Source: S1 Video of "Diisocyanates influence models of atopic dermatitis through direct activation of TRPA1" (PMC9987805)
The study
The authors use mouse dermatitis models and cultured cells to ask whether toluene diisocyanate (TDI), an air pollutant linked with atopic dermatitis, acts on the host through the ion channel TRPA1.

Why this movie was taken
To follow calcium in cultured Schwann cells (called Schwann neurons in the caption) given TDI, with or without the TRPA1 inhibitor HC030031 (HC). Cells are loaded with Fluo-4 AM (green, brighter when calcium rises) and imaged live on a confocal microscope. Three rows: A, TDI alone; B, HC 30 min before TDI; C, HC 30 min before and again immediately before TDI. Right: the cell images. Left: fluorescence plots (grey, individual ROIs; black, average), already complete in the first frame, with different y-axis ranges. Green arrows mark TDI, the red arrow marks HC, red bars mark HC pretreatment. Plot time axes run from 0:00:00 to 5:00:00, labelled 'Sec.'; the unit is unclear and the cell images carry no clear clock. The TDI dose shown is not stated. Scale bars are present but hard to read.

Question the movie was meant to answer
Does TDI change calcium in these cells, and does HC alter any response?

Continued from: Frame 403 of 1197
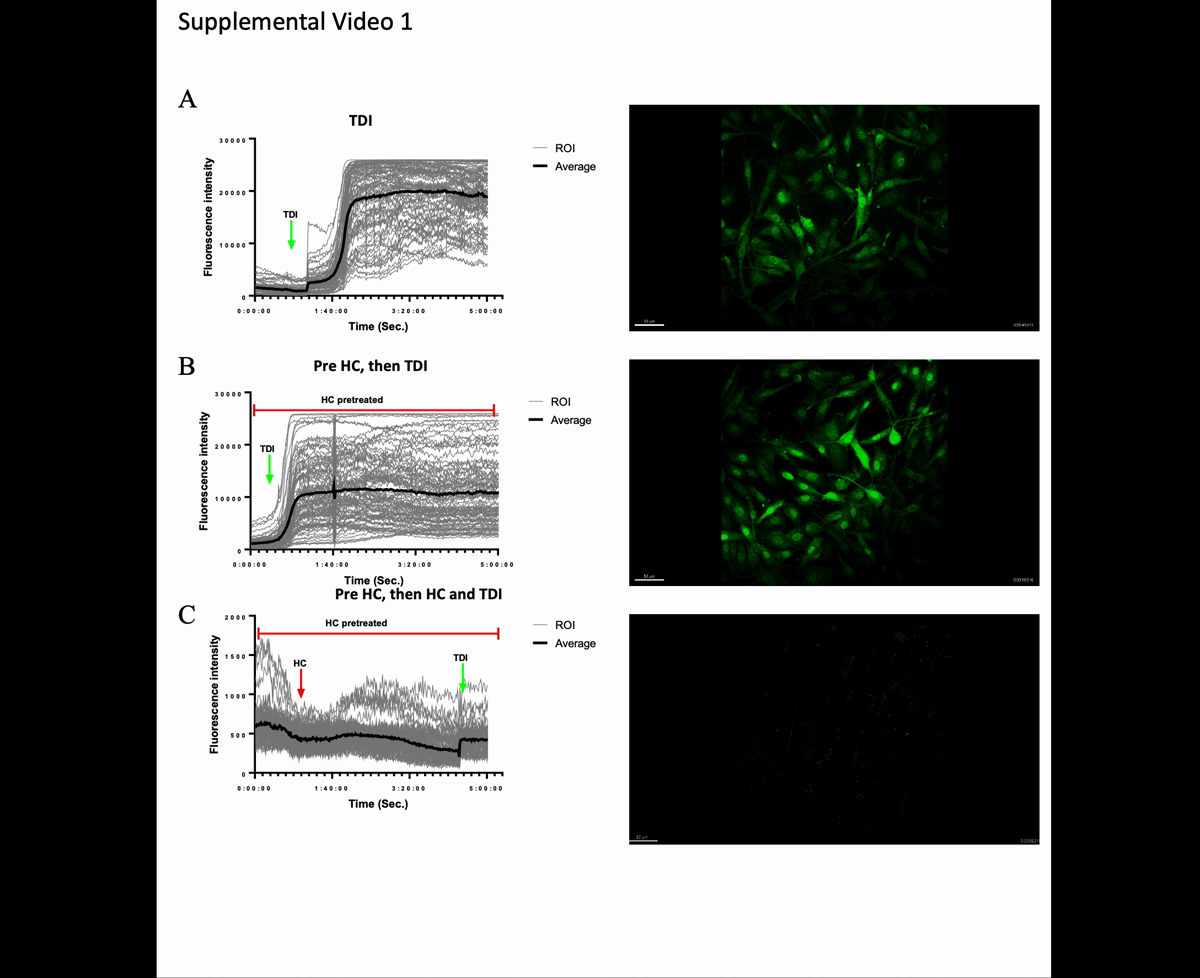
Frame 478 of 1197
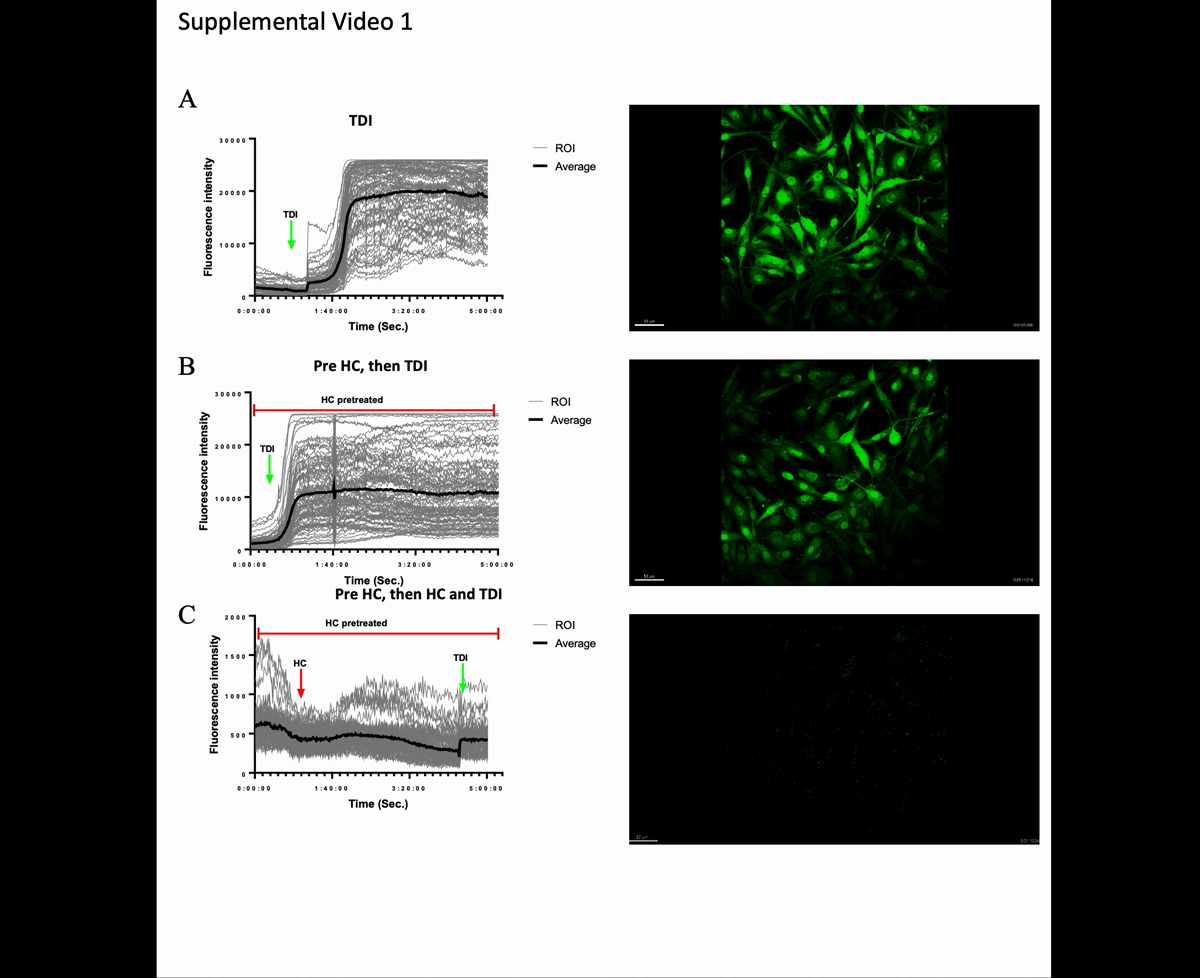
The Schwann cells given TDI alone go through the steep part of their calcium surge. Row A's mean Fluo-4 more than doubles in about 12 seconds; half the rise comes near 1:57, and cells across most of the field pass that point within a few seconds of each other, with no front. The climb then slows but has not stopped. Many nuclei are first outlined by a bright rim and fill a few seconds later, which suggests that calcium rises in the perinuclear cytoplasm or nuclear envelope and then enters the nucleoplasm. Cells along the lower edge stay dim and lag, either because they respond later or because they lie out of the focal plane.

HC-pretreated row B cells hold a plateau that still creeps up. Their nuclei stay bright, while grainy signal around them strengthens. Calcium or dye may be accumulating in perinuclear organelles, although a focus shift could do the same. There is no general recovery to rest.

A already looks more strongly filled than B, matching its higher plotted average. Partial HC inhibition would fit, but so would differences in dye loading, cells or TDI delivery.

Row C stays dark, just after its second HC dose and still before TDI, so block remains untested.

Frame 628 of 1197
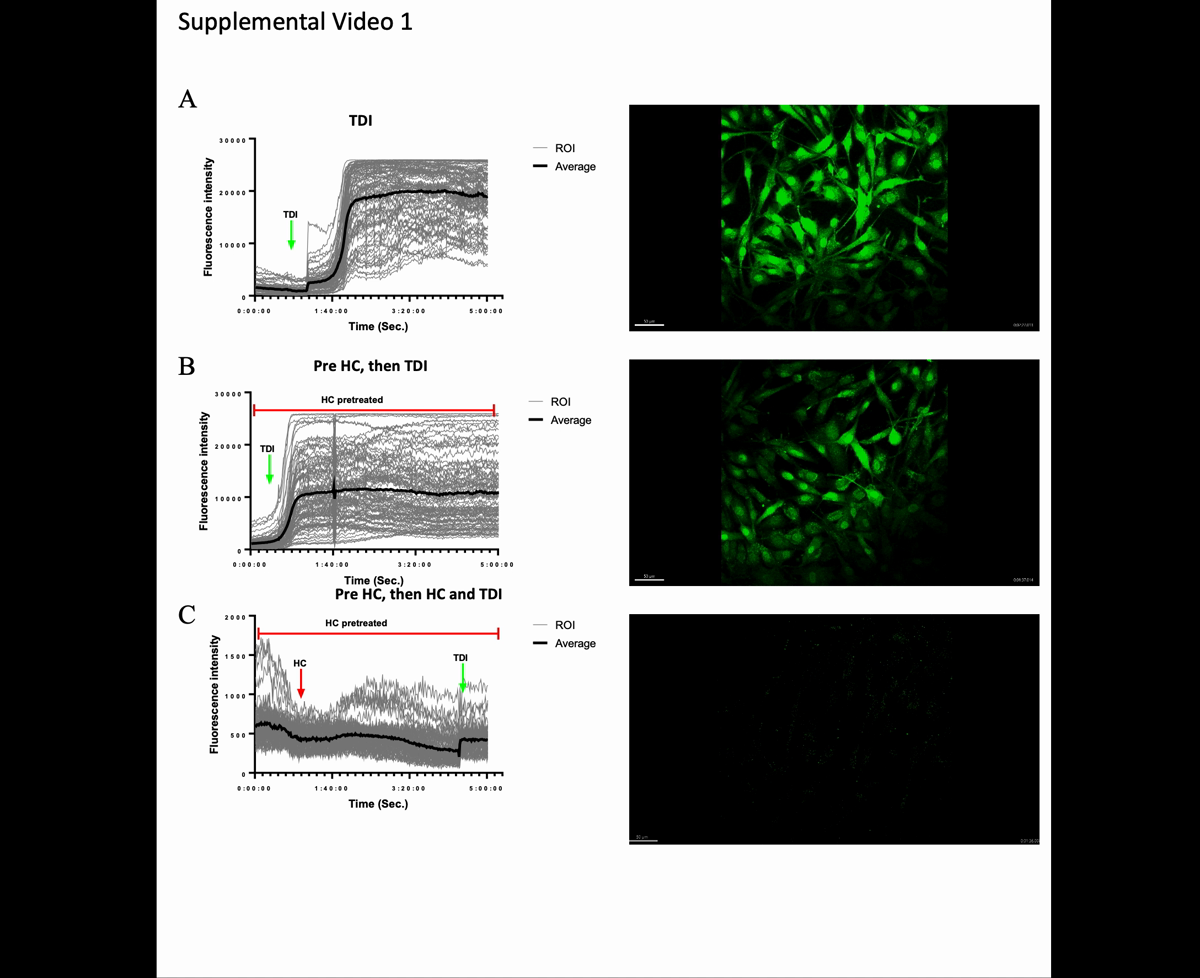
The Schwann cells given TDI alone hold their calcium high and still add to it slowly. In row A, Fluo-4 strengthens modestly in many bodies and processes, and dim cells along the lower edge become easier to see, matching weaker traces that keep climbing on the plot. Without recovery, a single brief store release is an unlikely full explanation. Continued entry is more likely, perhaps through covalently modified TRPA1 that closes poorly, though store-operated channels or impaired pumps could also sustain it. Cells keep their dye and processes, which argues against gross membrane rupture but not a small leak.

HC-pretreated row B cells also stay raised but add little. Weak and strong responders coexist, and several cells show grainy perinuclear signal around the nucleus. Pretreatment has therefore not abolished the response; its lower level still cannot be assigned to TRPA1 inhibition.

Row C stays nearly dark, with faint speckles, probably after its second HC dose but before TDI.

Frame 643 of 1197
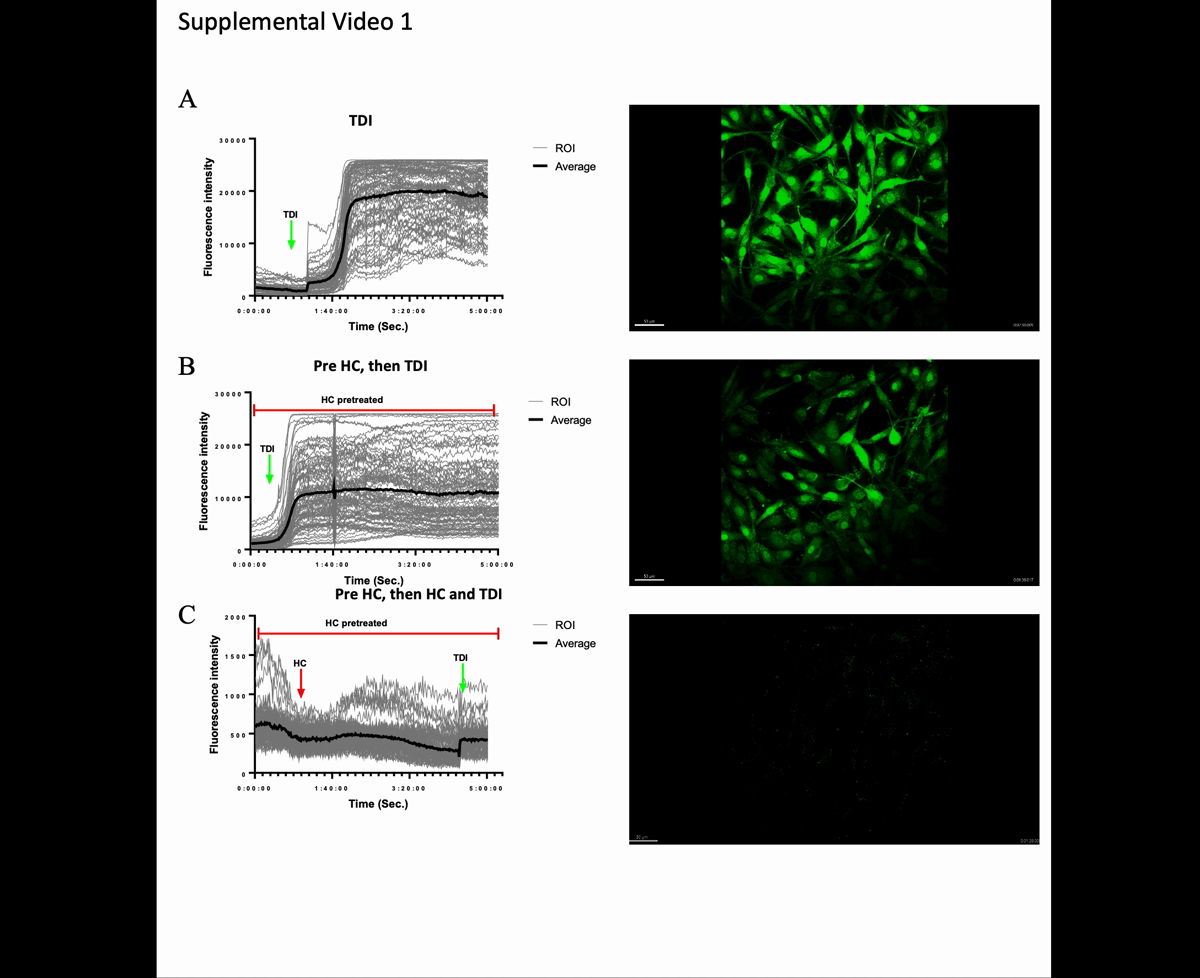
The Schwann cells given TDI alone stay on their calcium plateau, with no new step, oscillation or return toward rest. In row A the same bodies and processes keep nearly the same Fluo-4 level, as expected if entry and extrusion are close to balanced. Saturation could hide slow changes in the brightest cells, but the unsaturated cells are steady too.

HC-pretreated row B cells also stay raised. Near the end of the interval the cells on one side dim by about a tenth and look grainier, with a darker surround to some nuclei, while those on the opposite side brighten by a similar amount. Opposite changes sorted by position, in strong and weak responders alike, point to a slight tilt of the focal plane rather than coordinated calcium clearance. The plot carries a momentary spike through nearly all B traces at once, probably a similar disturbance, but its timing cannot be matched securely here.

Row C remains dark with faint, shifting speckles, and probably still precedes TDI. Nothing in this interval changes the comparison or tests HC block further.

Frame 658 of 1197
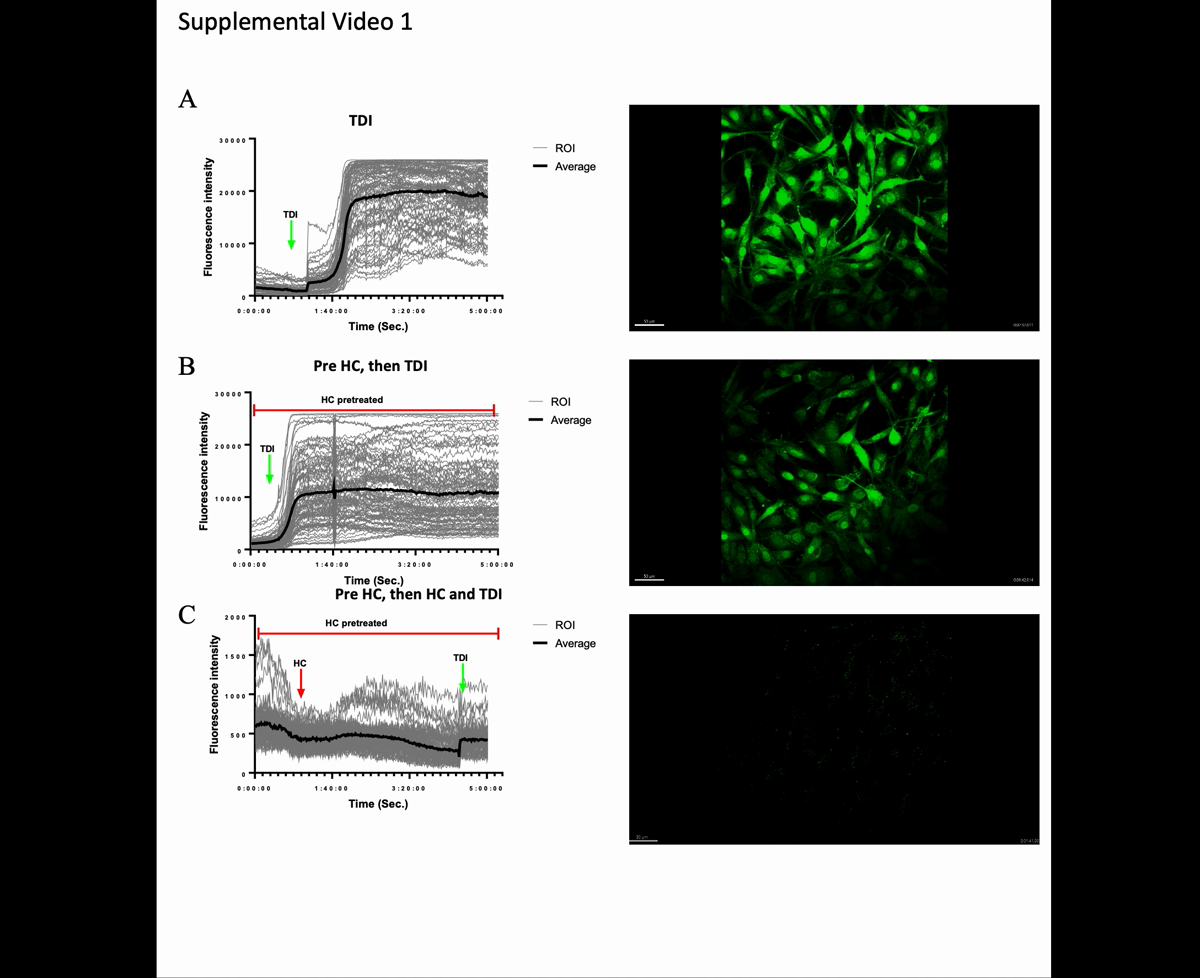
The Schwann cells in both responding rows still hold calcium high, and the only abrupt change, in row B, is probably a mechanical disturbance. For about a second, many HC-pretreated cells toward one side dim sharply while others show brighter nuclei, then nearly all regain their earlier shape and Fluo-4 level. Calcium extrusion and re-entry would hardly reverse so completely and so fast across many cells, whereas a tilted or shifted focal plane would. Row B's barely legible clock seems to pass 1:40 here, where its plot spikes, so the timing match I called insecure now looks good. The spike should not be read as a calcium transient or a pulse of HC action, and the return shows that the plateau survived.

The cells given TDI alone stay close to their plateau, with no comparable jolt. Row C remains dark with faint speckles, probably still before TDI, so the test of HC block is unchanged.

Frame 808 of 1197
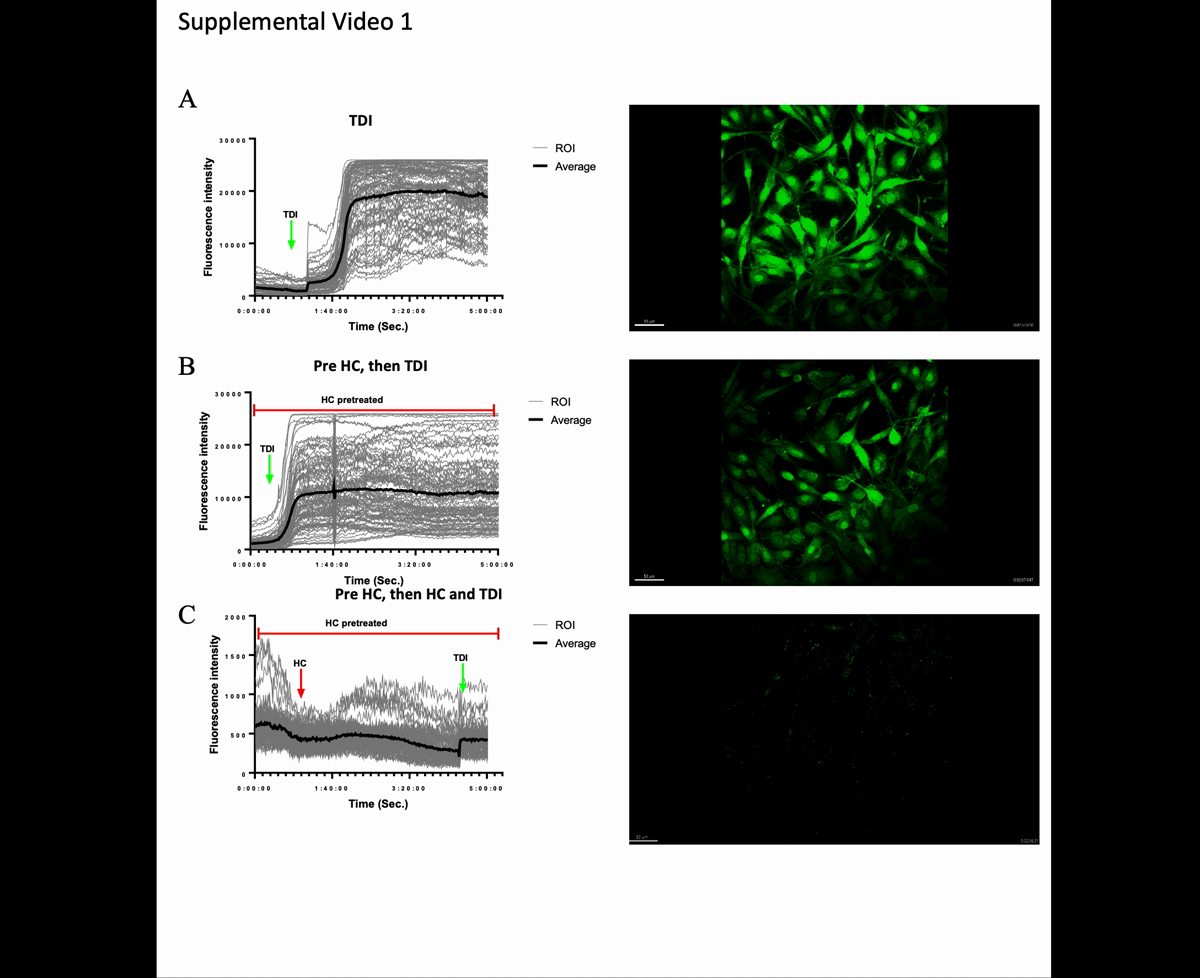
The Schwann cells in both responding rows keep calcium raised, with no recovery or oscillation. With TDI alone, the row A bodies and processes hold nearly the same Fluo-4 level, up by about a twentieth. The HC-pretreated row B cells keep their mix of strong and weak responders after the brief jolt. About a third of them brighten and a third dim modestly, but these changes follow position in the field and leave the average flat, so the focal plane is probably still settling. If the faint clocks and plot spike are matched correctly, the plots span about five minutes, so row B's plateau has outlasted a minute. Sustained entry or impaired extrusion therefore fits better than one brief store release, but neither identifies TRPA1 as the route.

Row C cells regain slightly brighter, patchy speckles along a few elongated outlines. Their clock, near 2:06, falls on the shallow rise in the plot, after the second HC dose and well before TDI. TDI cannot explain this rise. Focus drift, moving dye-filled organelles or slight calcium changes remain possible. The weak, shifting baseline makes row C's later TDI test harder to read.

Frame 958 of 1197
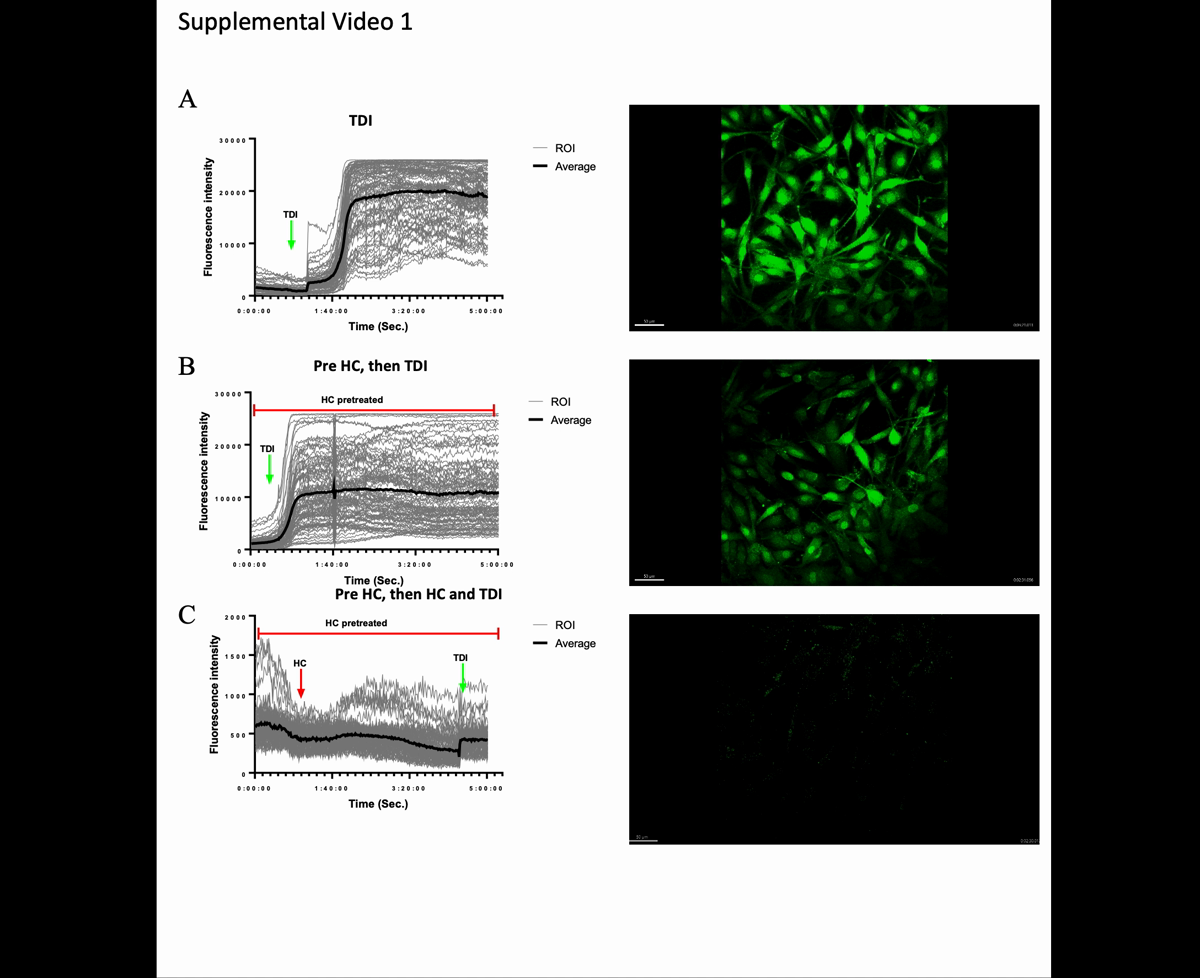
The Schwann cells given TDI alone, and those pretreated with HC before TDI, keep their calcium raised for roughly another 25 seconds, judging from the faint row B clock. In both rows the same bodies and processes hold nearly the same Fluo-4 level, and weak responders neither catch up nor recover. Oval nuclei stand out slightly more in some row A cells, but a small focus shift could do this.

The lack of decay is informative because in other cells, high calcium inactivates TRPA1. If TRPA1 carries this entry, enough channels must stay open, perhaps through covalent modification, to offset inactivation and pumping. Store-operated entry or weakened pumps would look the same, and saturation could hide slow decline in the brightest cells.

Row C cells stay very dim, with patchy speckles that shift but never fill whole cells. Their clock, near 2:30, still falls before TDI, so HC block remains untested there.

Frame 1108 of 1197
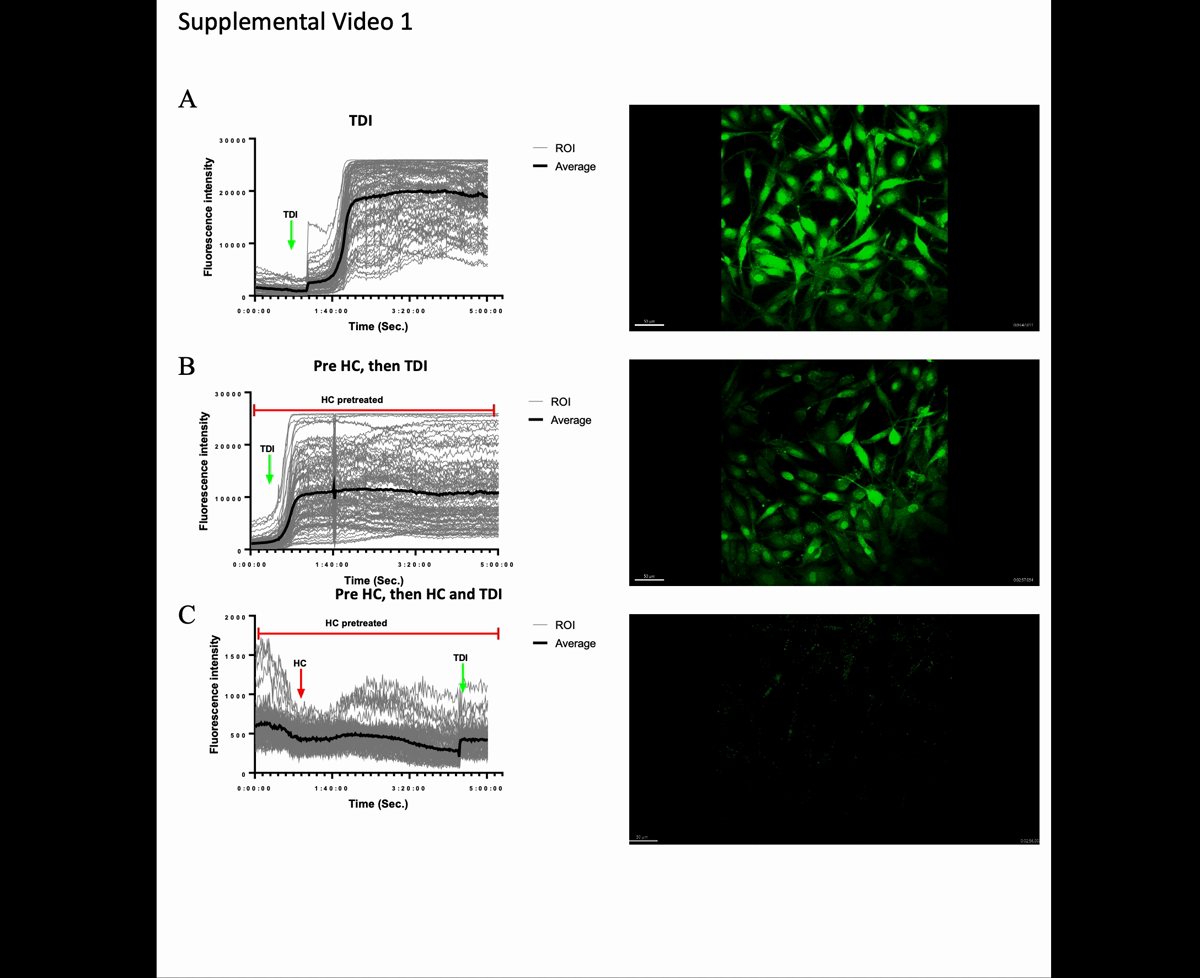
The Schwann cells in both responding rows have settled into a sustained high-calcium state, holding it for about another 25 seconds with no oscillation or recovery. With TDI alone, row A bodies and processes keep nearly the same Fluo-4 level. The cells have not visibly rounded, blebbed or retracted, so the calcium load has not yet caused overt collapse, although later toxicity remains possible. In HC-pretreated row B, strong and weak responders keep their ranks. Some nuclei look sharper and some bodies dimmer, but row B's plotted average stays almost flat here, so a slight focus drift is more likely than calcium clearance.

Row C's speckles thin slightly, matching its slow pre-TDI decline; bleaching, dye loss or focus drift could contribute. Its clock, near 2:56, is still roughly a minute and a half short of the TDI arrow. At this pace the movie will probably end first, leaving the test of repeated HC to the plot alone, with its brief post-TDI record.

